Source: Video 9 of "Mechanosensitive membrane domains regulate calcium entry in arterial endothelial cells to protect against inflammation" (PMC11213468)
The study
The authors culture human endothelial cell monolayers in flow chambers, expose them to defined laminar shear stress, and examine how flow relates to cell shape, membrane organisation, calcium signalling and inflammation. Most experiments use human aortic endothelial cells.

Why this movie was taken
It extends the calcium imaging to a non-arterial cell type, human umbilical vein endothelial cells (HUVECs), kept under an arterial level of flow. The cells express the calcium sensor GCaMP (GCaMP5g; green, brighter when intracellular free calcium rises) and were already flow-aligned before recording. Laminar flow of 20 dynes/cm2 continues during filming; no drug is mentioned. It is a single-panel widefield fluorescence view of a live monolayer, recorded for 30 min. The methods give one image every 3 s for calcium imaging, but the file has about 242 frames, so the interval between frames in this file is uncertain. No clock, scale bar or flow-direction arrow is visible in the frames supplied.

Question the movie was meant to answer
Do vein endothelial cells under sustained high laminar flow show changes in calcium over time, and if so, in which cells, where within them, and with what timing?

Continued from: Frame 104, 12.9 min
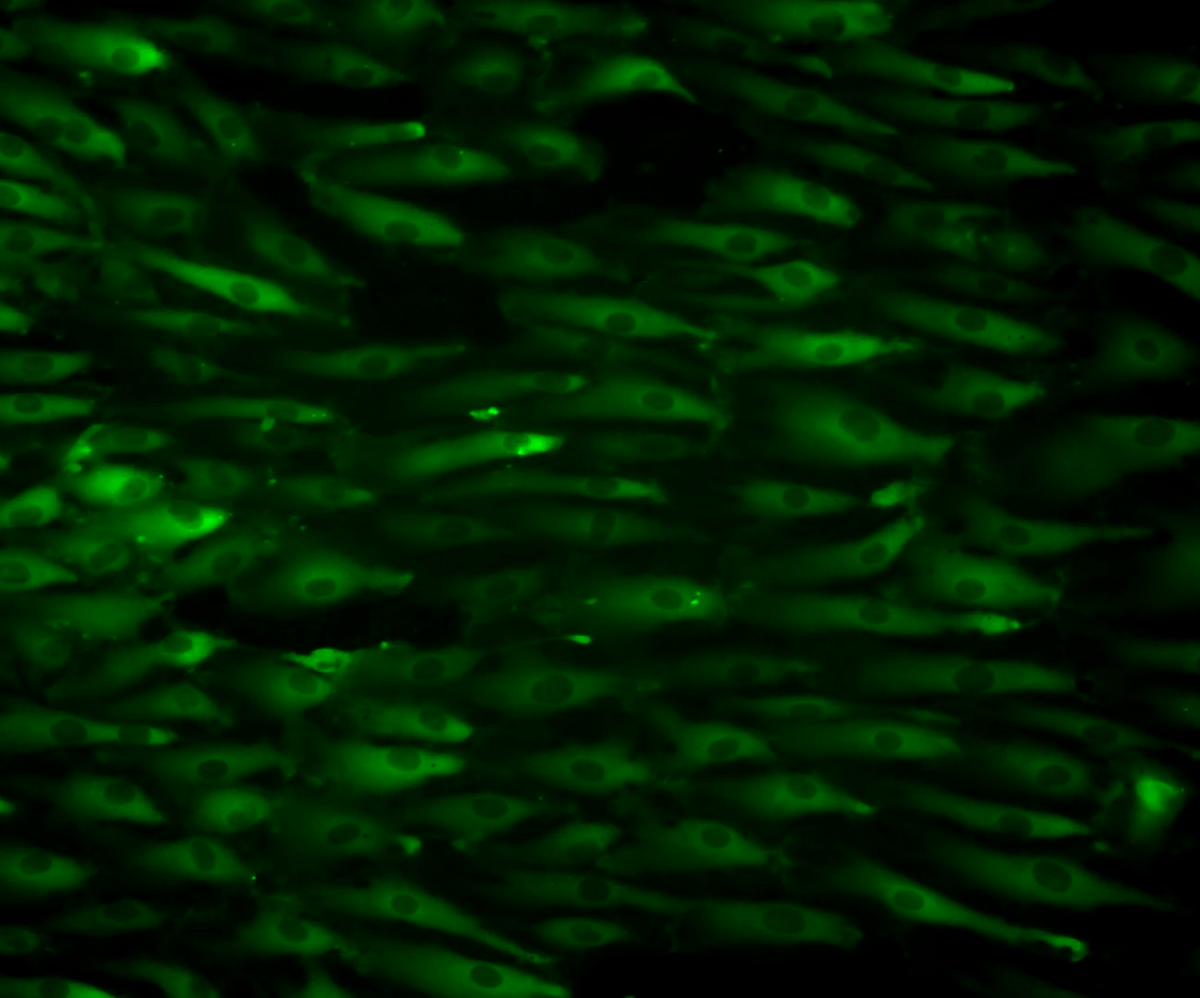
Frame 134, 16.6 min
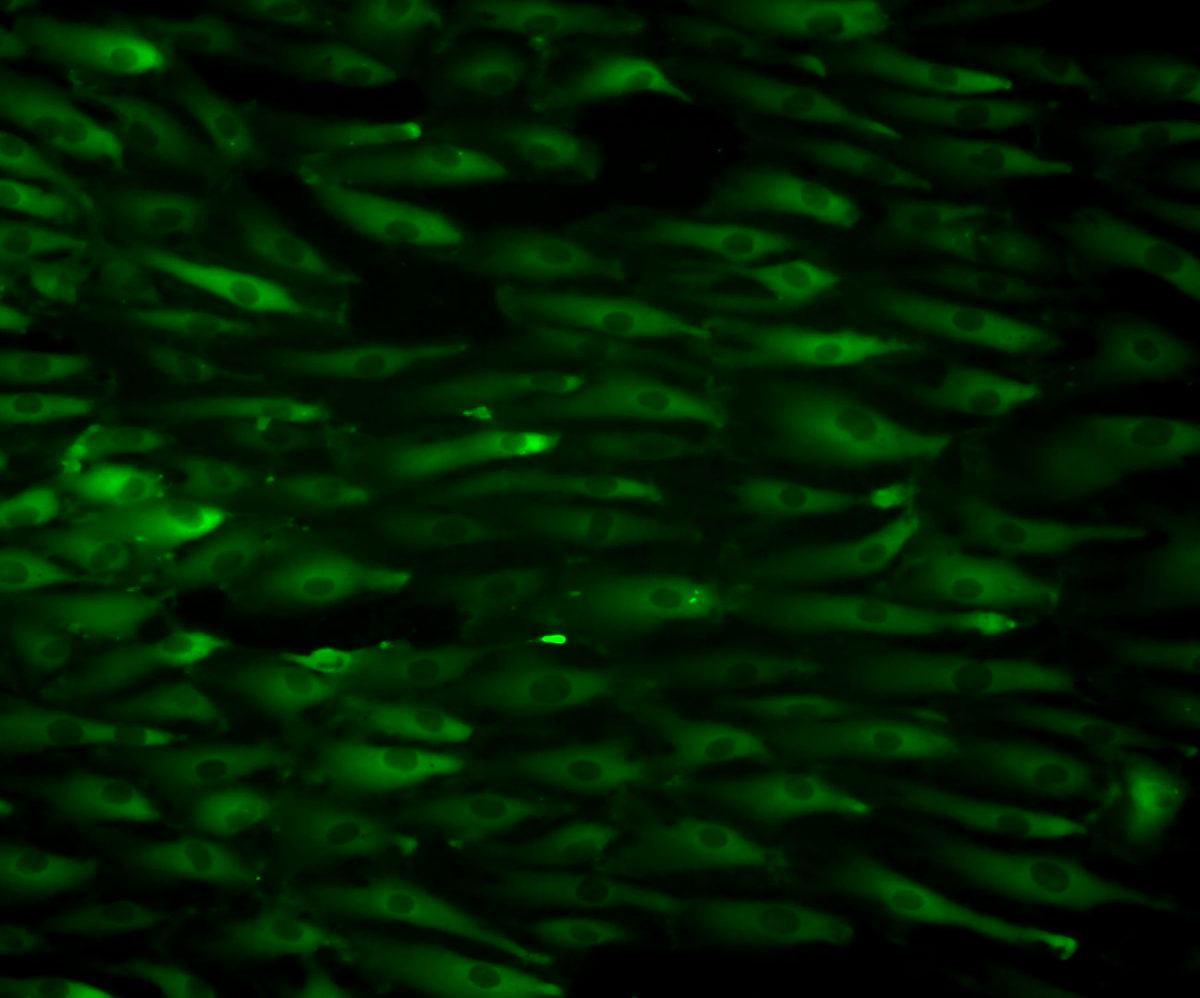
The vein cells signal mainly at cell ends that still face the same way, while the branched cell goes on firing. It rises again through its body and short extensions at 13.5 min, one minute after its last rise, and more weakly at 15.3 min, clearing each time by the next image 15 s later. Two ends in separate cells brighten at 14.0 min and fade by the next image, and at 14.8 min a third cell's end becomes intense. Its GCaMP signal grades down toward the nucleus and is gone by 15.0 min. This gradient fits local entry or release, with buffers and pumps limiting spread, though one image cannot exclude an incomplete wave. The tip that has fired about every 2 min since the start does so again at 14.3 and 15.8 min, so each active site keeps its own timing. Neighbours mostly stay near rest.

Near the large gap, a bright bead moves gradually toward the gap relative to surrounding cells, and a thin thread seems to join it to the gap edge. I earlier grouped such beads with debris, but this one may be a retracting process tip. It is steady until 16.3 min, then flares abruptly by 16.5 min. A rise within 15 s favours calcium over cytoplasm slowly gathering.

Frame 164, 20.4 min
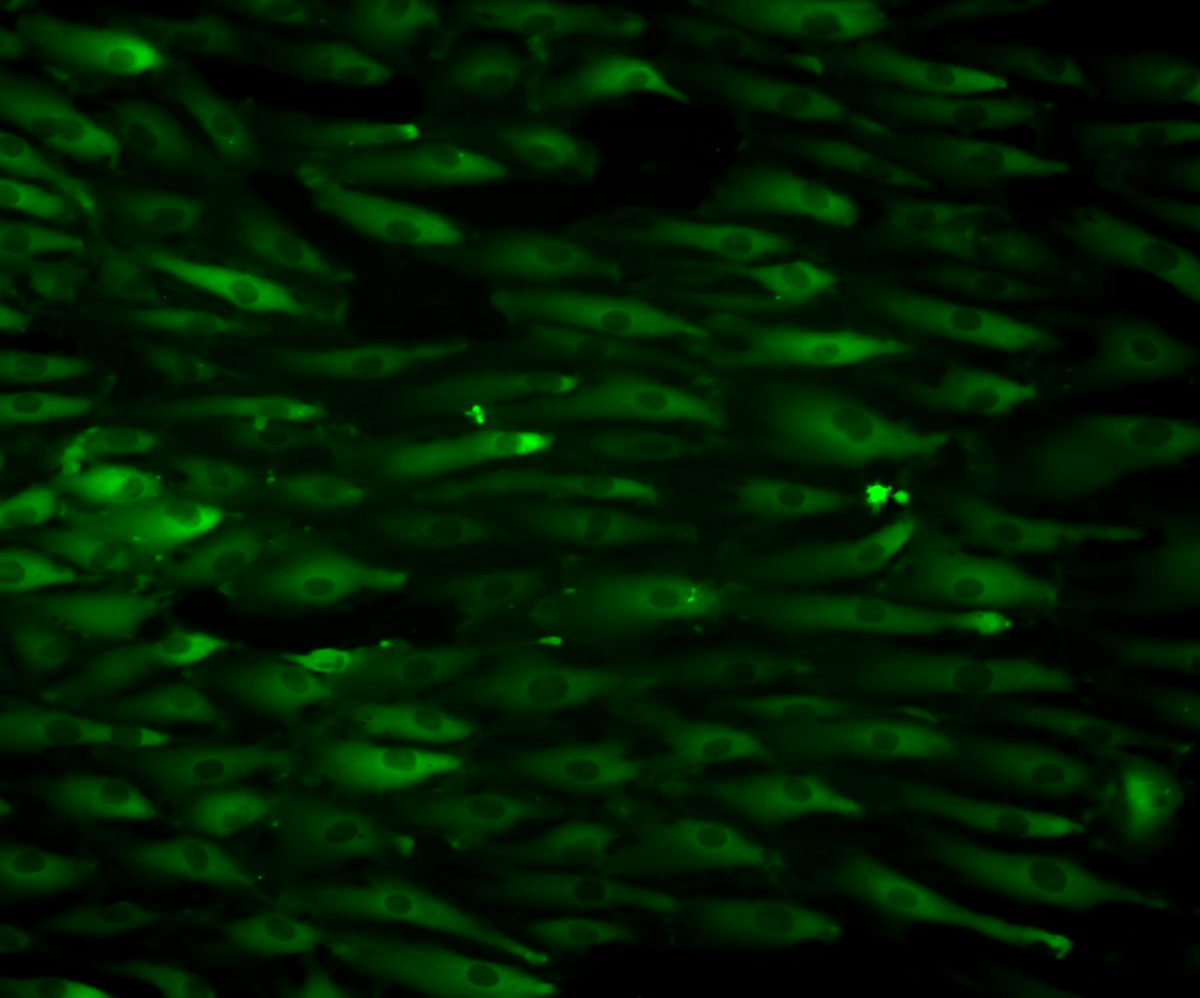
The clearest change is probably local breakdown: a fragment or cell end beside one narrow tail goes from a smooth cap to knobbly by 17.9 min, then contracts into bright, separate lobes by 20.4 min. This rounding resembles blebbing, in which cortex contracts and membrane bulges out. Its GCaMP signal roughly doubles between 17 and 20 min, which calcium entry or thicker cytoplasm could explain, then nearly doubles again within 15 s at 20.3 min, a jump that points to calcium. The adjacent cell keeps its nucleus and dim body, so whether it shed this piece or a small dying cell lay there is unclear. A smaller remnant nearby also becomes more compact.

The bead near the large gap is back to its usual brightness by 16.8 min, 15 s after its flare, and barely moves afterwards. Gathering cytoplasm would not reverse so quickly, so the flare was probably calcium.

Healthy vein cells keep signalling: two ends brighten at 17.3 min, and another at 17.8 and again at 19.8 min. Broader rises also occur, in the branched cell at 16.8 min, at the front of the cell partly out of view at 17.5 min, and through the body of the branched cell's neighbour at 18.3 min. Cells around the blebbing piece stay near rest, so it evokes no visible wave.

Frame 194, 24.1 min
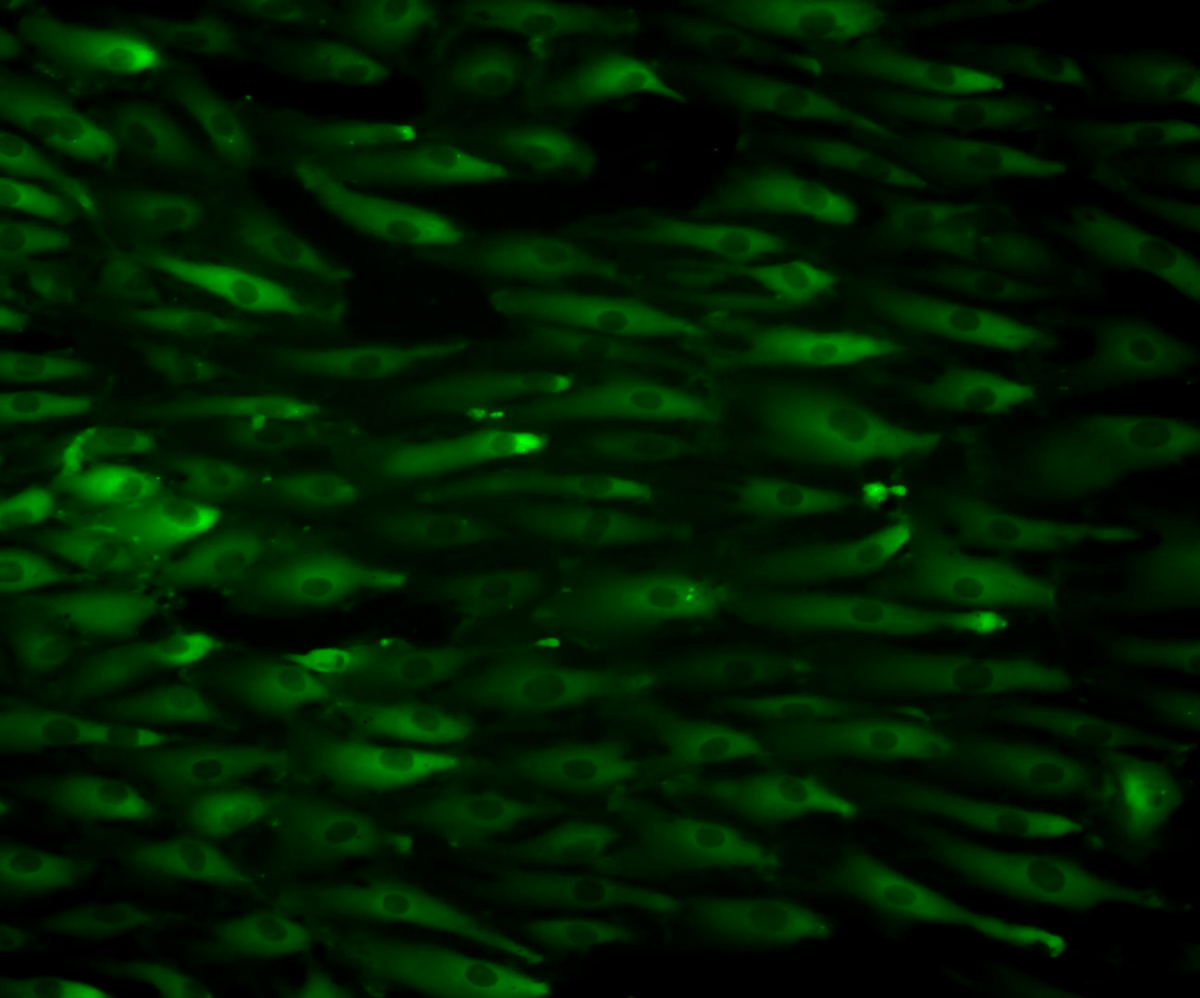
The vein cells keep signalling locally and out of step, mostly at ends facing the shared direction. Narrow tips light at 21.3 and 21.5 min and another cell's end at 22.3 min, each fading by the next image. A further cell's end brightens slightly at 22.8 min, returns fully to rest by 23.0 min, then becomes intense at 23.5 min and clears 15 s later. These are two separate rises rather than one growing signal, and the same end was intense at 14.0 and 20.0 min. Channel entry amplified by nearby ER release could produce the stronger one, with pumps clearing it; the body stays dim, so it did not go cell-wide. At 22.5 min a different, dim cell brightens through much of its body around the nucleus, so broader transients continue too.

The blebbed fragment loses its sudden flare by 20.5 min, then settles into two main lobes and stays about twice as bright as before blebbing, fluctuating without a steady decline. Repeated calcium rises or changes in thickness could explain that. The smaller remnant separates into a row of beads. A narrow cell end beside the larger fragment becomes blunter and slightly brighter, possibly retracting. The surrounding cells keep their alignment.

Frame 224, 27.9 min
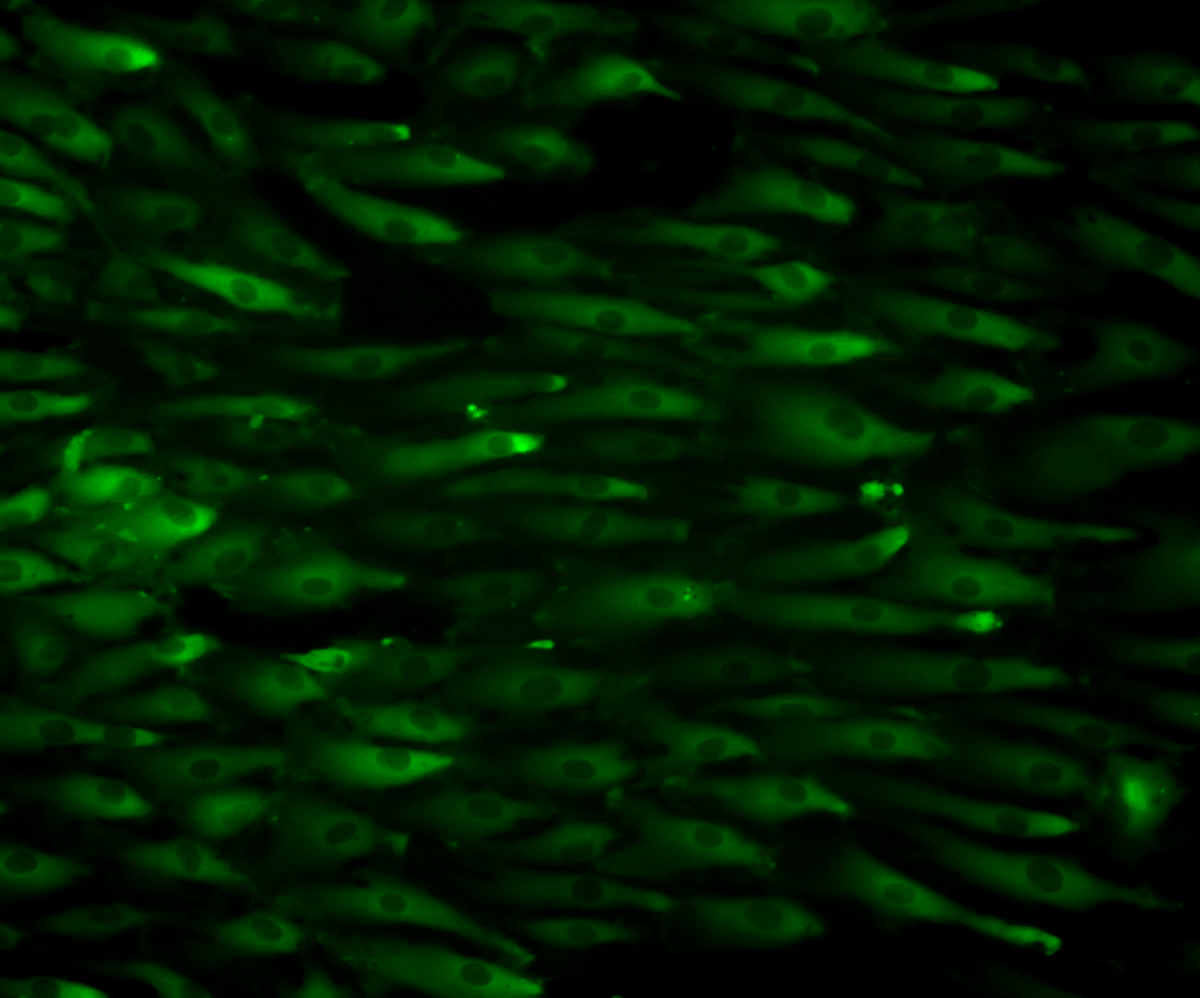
Most vein cells stay near resting calcium, with local signalling at a few ends and two larger rises. At 25.0 min the cell partly out of view brightens through its visible body, and the branched cell rises through its compact body in the same image; both are near rest 15 s later. They lie several cell widths apart with quiet cells between, so coincidence is as likely as coupling. Both have fired many times before, so activity is concentrated in certain cells under unchanging flow. At 26.5 min two well-separated cells brighten at the end facing the shared direction, one of them the tip that has fired repeatedly since the start, and both are dim again by 27.2 min while their bodies stay near rest. Probably small releases or channel openings at the ends are usually cleared before they recruit ER stores throughout the cell.

The blebbed fragment slowly loses about a fifth of its GCaMP signal, consistent with calcium falling or sensor leaking out. Its main lobe stays rounded while the smaller lobe changes shape on a thin bridge. The smaller remnant's beads rearrange repeatedly between a row and a compact cluster, so they are probably loosely tethered and moved by flow; the earlier row need not have been a step in breakdown. Surrounding cells remain aligned and show no calcium response to either piece.

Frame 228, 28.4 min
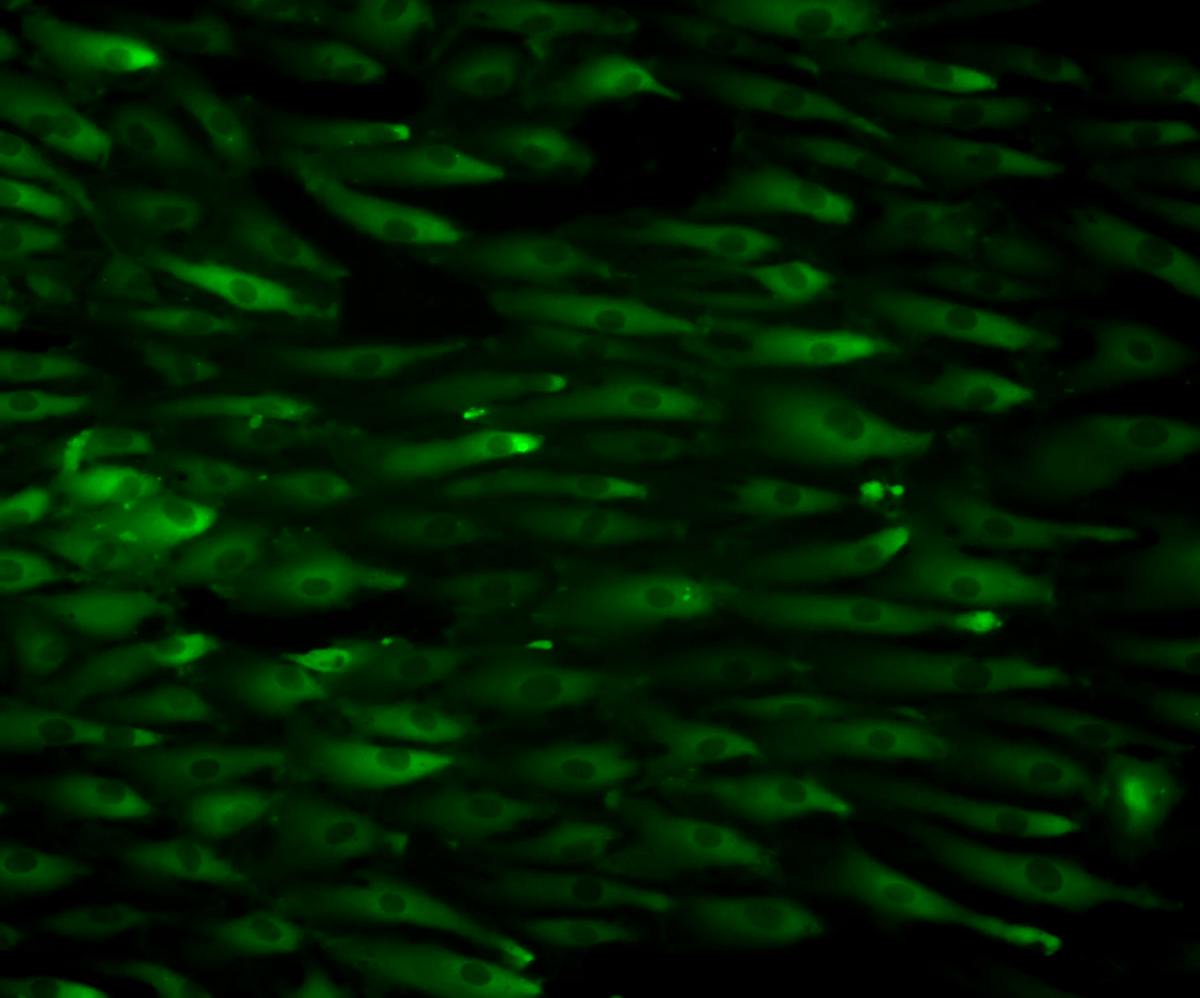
One vein cell starts another local calcium signal at its narrow tail, again at the end facing the shared direction. The tail is dim through 28.1 min and bright in the image shown at 28.2–28.4 min, while the cell body and the cell lying alongside stay near rest. The same tail has fired before, at 13.8, 16.8 and 21.3 min, so it is a reusable site with irregular timing. An onset within 15 s and without a change of shape fits channel opening at the tail, perhaps amplified by nearby ER release. It has not spread beyond the tail so far, and its clearance is not yet seen.

A cell near the layer's centre keeps a bright end throughout, unlike the brief tip events. That could be sustained calcium entry or thicker, sensor-rich cytoplasm, so steady brightness alone should not be counted as a transient.

The smaller remnant's beads swing from a cluster back into a row between 28.1 and 28.2 min, supporting loose tethering in the flow. The rest of the layer remains aligned, with no whole-cell rise.

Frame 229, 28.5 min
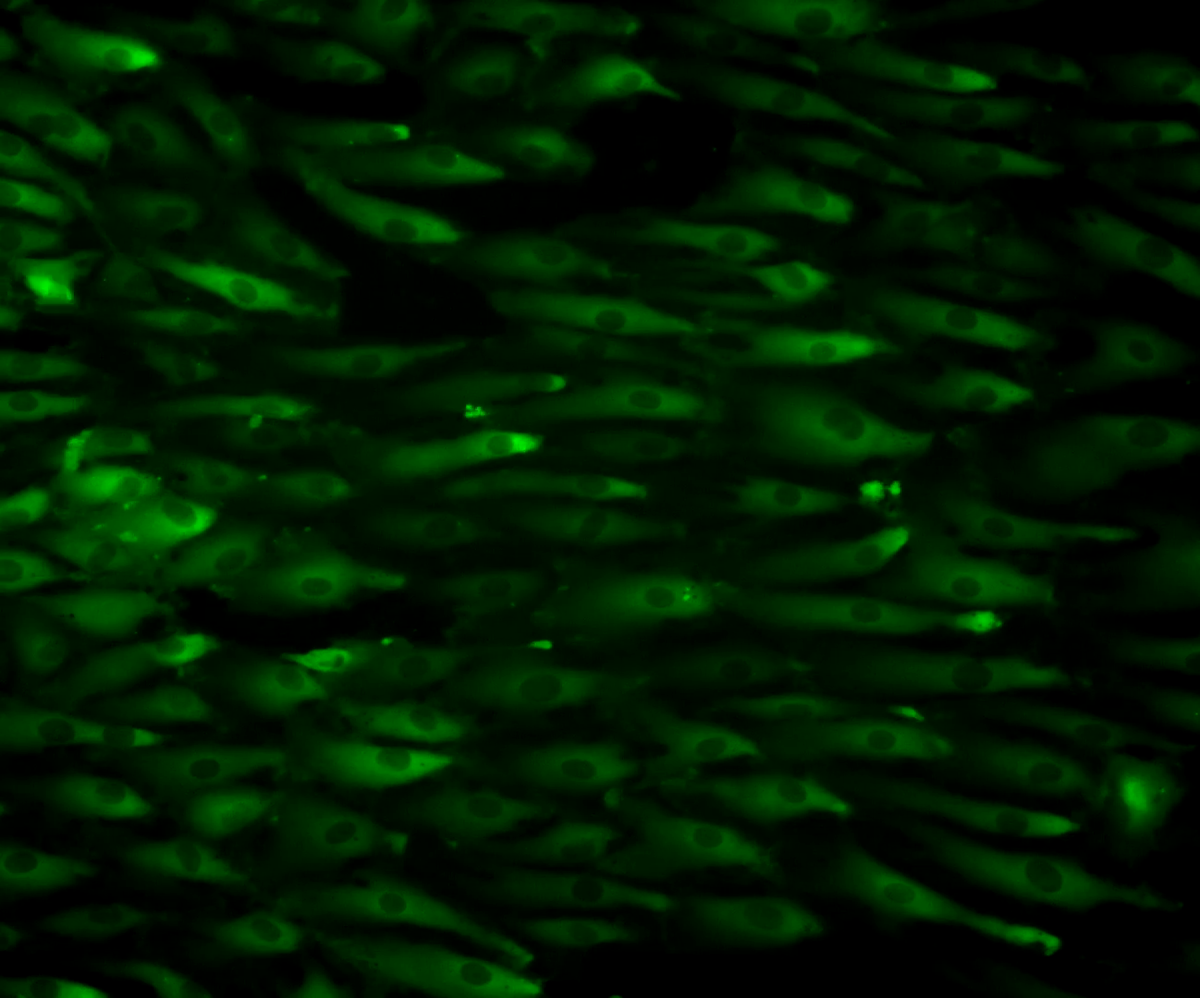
The branched vein cell fires once more, raising calcium through most of its visible body, so large transients still occur late under unchanging flow. It was dim at 28.4 min. In the next distinct image, 15 s after the last, its GCaMP signal is intense in the compact body and weaker in the thin extensions, which reveal more of an existing outline. This is its strongest rise since 13.5 min, after weaker ones in between, so its stores can still support a large response. The speed fits regenerative IP3-receptor release from the ER, perhaps with channel entry. I see no tip signal beforehand, but a trigger between images could be missed. Adjacent cells stay near rest, so there is no spread yet, and clearance hasn't been seen.

Meanwhile, the narrow tail that fired at 28.2 min is dim again without its signal reaching the cell body. It was bright in only one image, so its calcium rose and cleared within 30 s, probably removed by pumps once entry or release stopped. Another narrow cell end, far across the layer, lights as this one fades; the distance and the quiet cells between suggest independent events.

